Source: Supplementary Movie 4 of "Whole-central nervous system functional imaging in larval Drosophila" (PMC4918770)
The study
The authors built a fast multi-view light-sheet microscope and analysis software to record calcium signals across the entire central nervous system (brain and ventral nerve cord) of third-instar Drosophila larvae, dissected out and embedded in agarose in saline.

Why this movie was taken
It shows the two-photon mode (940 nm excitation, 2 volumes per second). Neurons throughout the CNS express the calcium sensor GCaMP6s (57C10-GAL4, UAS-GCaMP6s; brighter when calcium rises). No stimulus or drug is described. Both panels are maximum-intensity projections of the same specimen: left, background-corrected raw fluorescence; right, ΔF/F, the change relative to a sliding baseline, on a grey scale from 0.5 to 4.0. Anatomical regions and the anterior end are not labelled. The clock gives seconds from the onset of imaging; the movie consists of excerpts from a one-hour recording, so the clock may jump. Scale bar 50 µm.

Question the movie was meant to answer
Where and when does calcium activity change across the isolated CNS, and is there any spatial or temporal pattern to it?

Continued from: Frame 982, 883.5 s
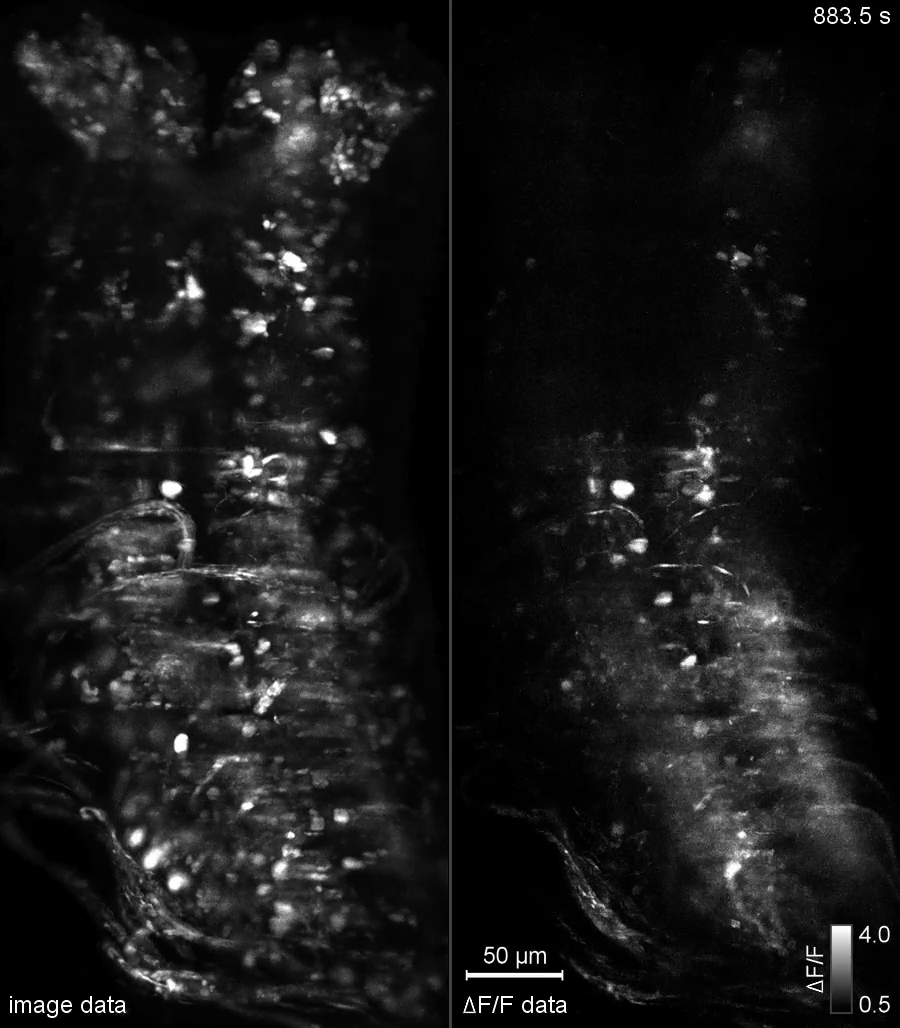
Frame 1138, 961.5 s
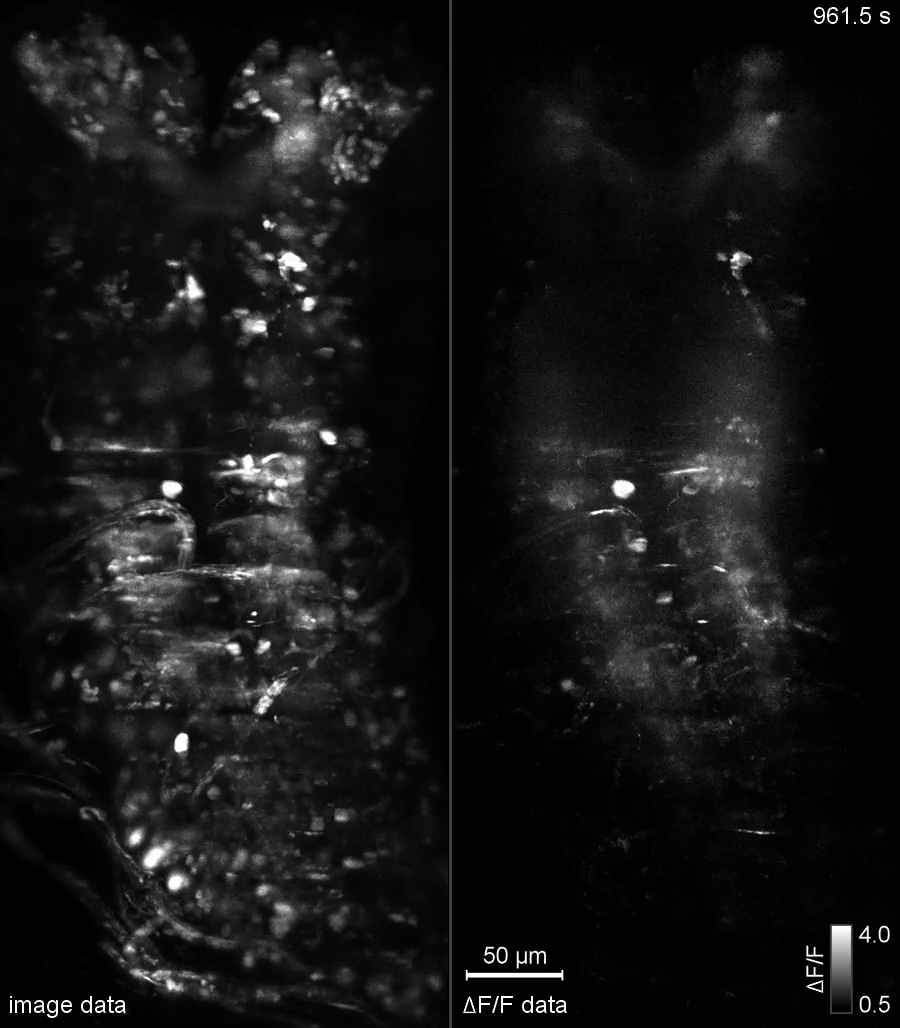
The cord ends its wave, rests for tens of seconds, then starts a bilateral bout that again involves both brain lobes. By 897 s neuropil and nerves are almost silent while the segmental midline somata still glow. These cells dim by 909 s and are nearly dark by 922.5 s, again fitting slow somatic clearance.

At 948 s the commissural fibre and its curved continuation light up almost alone, as at 864 s. This repeat strengthens the idea that these neurons are recruited early, although it cannot show that they trigger bouts. By 961.5 s, when middle neuropil is active on both sides, the fibre has partly dimmed, so its activity does not simply follow bout strength.

The lobes and the band linking them rise at 952.5–954 s, just before the cord does, resembling the 422–428 s bout and suggesting shared or descending drive. Somata at one lobe's base are active too. Midline somata are loaded most strongly near the brain, while the far end and its nerves remain mostly dark. One thin distal fibre stays active from 909 s through rest, probably firing independently of the bouts.

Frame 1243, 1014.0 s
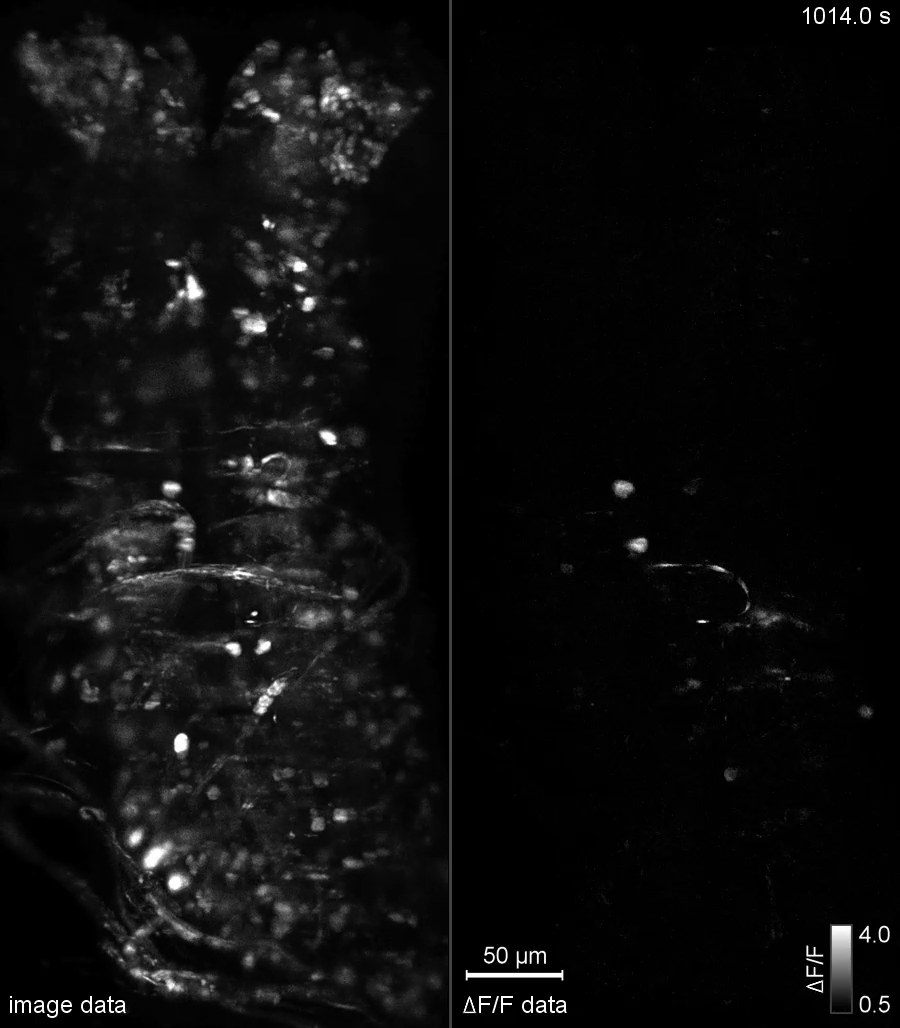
The cord turns its bilateral bout into two waves away from the brain, then shuts down into rest. Middle neuropil on the favoured side flares at 969 s, and by 970.5 s the front has reached the far neuropil, tip and nerves. A second wave leaves the middle at 975 s and reaches the tip by 976.5–978 s, again crossing the last 100 µm in about 2 s. A nerve root on the favoured side forms the brightest focus and probably carries motor output. Brain-side neuropil dims with each wave and partly recovers, as in earlier bouts.

By 979.5 s the tip has partly dimmed and more somata are loaded at successive levels. The lobes are already fading while the cord stays strongly active, so brain activity again does not track cord output.

Neuropil is almost silent by 988.5 s, and most somata fade slowly until 1014 s. One midline-crossing fibre and its loop stay lit throughout, though thin processes should clear calcium quickly, so it probably keeps firing; injury or slow calcium handling is possible. If this is the fibre active at 864 and 948 s, its activity cannot by itself signal an approaching bout.

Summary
The isolated larval CNS generates recurring activity without body feedback: quiet periods alternate with ten bouts lasting tens of seconds. Each bout builds in brain-side and middle cord neuropil, and most then send out waves. Thirteen waves run away from the presumed brain (four at 21.5–44 s, then about 208, 217, 272.5, 287, 368, 693, 883.5, 970.5 and 977 s), crossing the last 100 µm in roughly 2 s. They match fictive backward crawling and are probably relayed between segments. One slower wave runs from the tip toward the brain (804–810 s), as in fictive forward crawling. In other bouts the far end fires in pulses that lead to no clear wave (431, 438.5, 747, 873 s).

Nerve roots and far-end nerves brighten with waves and pulses, probably carrying motor output. Brain-side neuropil dims during each backward-type wave and usually recovers after it, and the active lobe usually weakens too, so the two ends of the CNS alternate. Midline somata keep glowing after neuropil falls silent, because somatic calcium probably clears slowly. The lobes rise before the cord in some bouts (422, 741, 798, 952.5 s) and with or after it in others, but neither time the waves nor scale their output.

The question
The movie largely answers this. Activity is ordered in space and time: bouts concentrate in middle cord neuropil, often favour one side, and are separated by near-silence (829.5 and 1014 s, when mainly midline somata and a few processes remain lit). Following each level over time shows fronts travelling away from the brain in most bouts and toward it once. Frame pairs at 269.5–271, 365–366.5, 690–691.5 and 882–883.5 s catch such fronts part-way.

It does not settle what starts bouts, whether tip pulses are descending or local in origin, or which behaviour each pattern would drive without muscles. Sensor kinetics and volume rate limit fine timing, orientation rests on recognising the brain lobes, and excerpts prevent measuring a long-term rhythm.

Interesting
1. One cord side dominates most waves, and the lobe on that side is the more active one. In other isolated cords, left-right asymmetry often accompanies backward waves and needs the brain and subesophageal region (PMC4637366), so this could be turning-like output; dissection damage or uneven imaging is possible. I am confident of the bias, not its cause. Compare many preparations, flip their mounting, and silence or cut connections from one lobe.

2. Cortical cells in that lobe activate by 769.5 s and remain bright in raw fluorescence at 829.5 and 1014 s, although ΔF/F fades. They may be in a lasting active state or stressed by light or injury; I am unsure. Use a fixed baseline, vary laser dose, record electrically, and apply a viability dye.

3. A midline-crossing fibre lights before surrounding neuropil at 864 and 948 s, and a similar one persists through rest to 1014 s. It may belong to early-recruited interneurons, though its persistence weakens a trigger role. I have low confidence that it is one cell. Label it sparsely, then activate or silence it optogenetically.

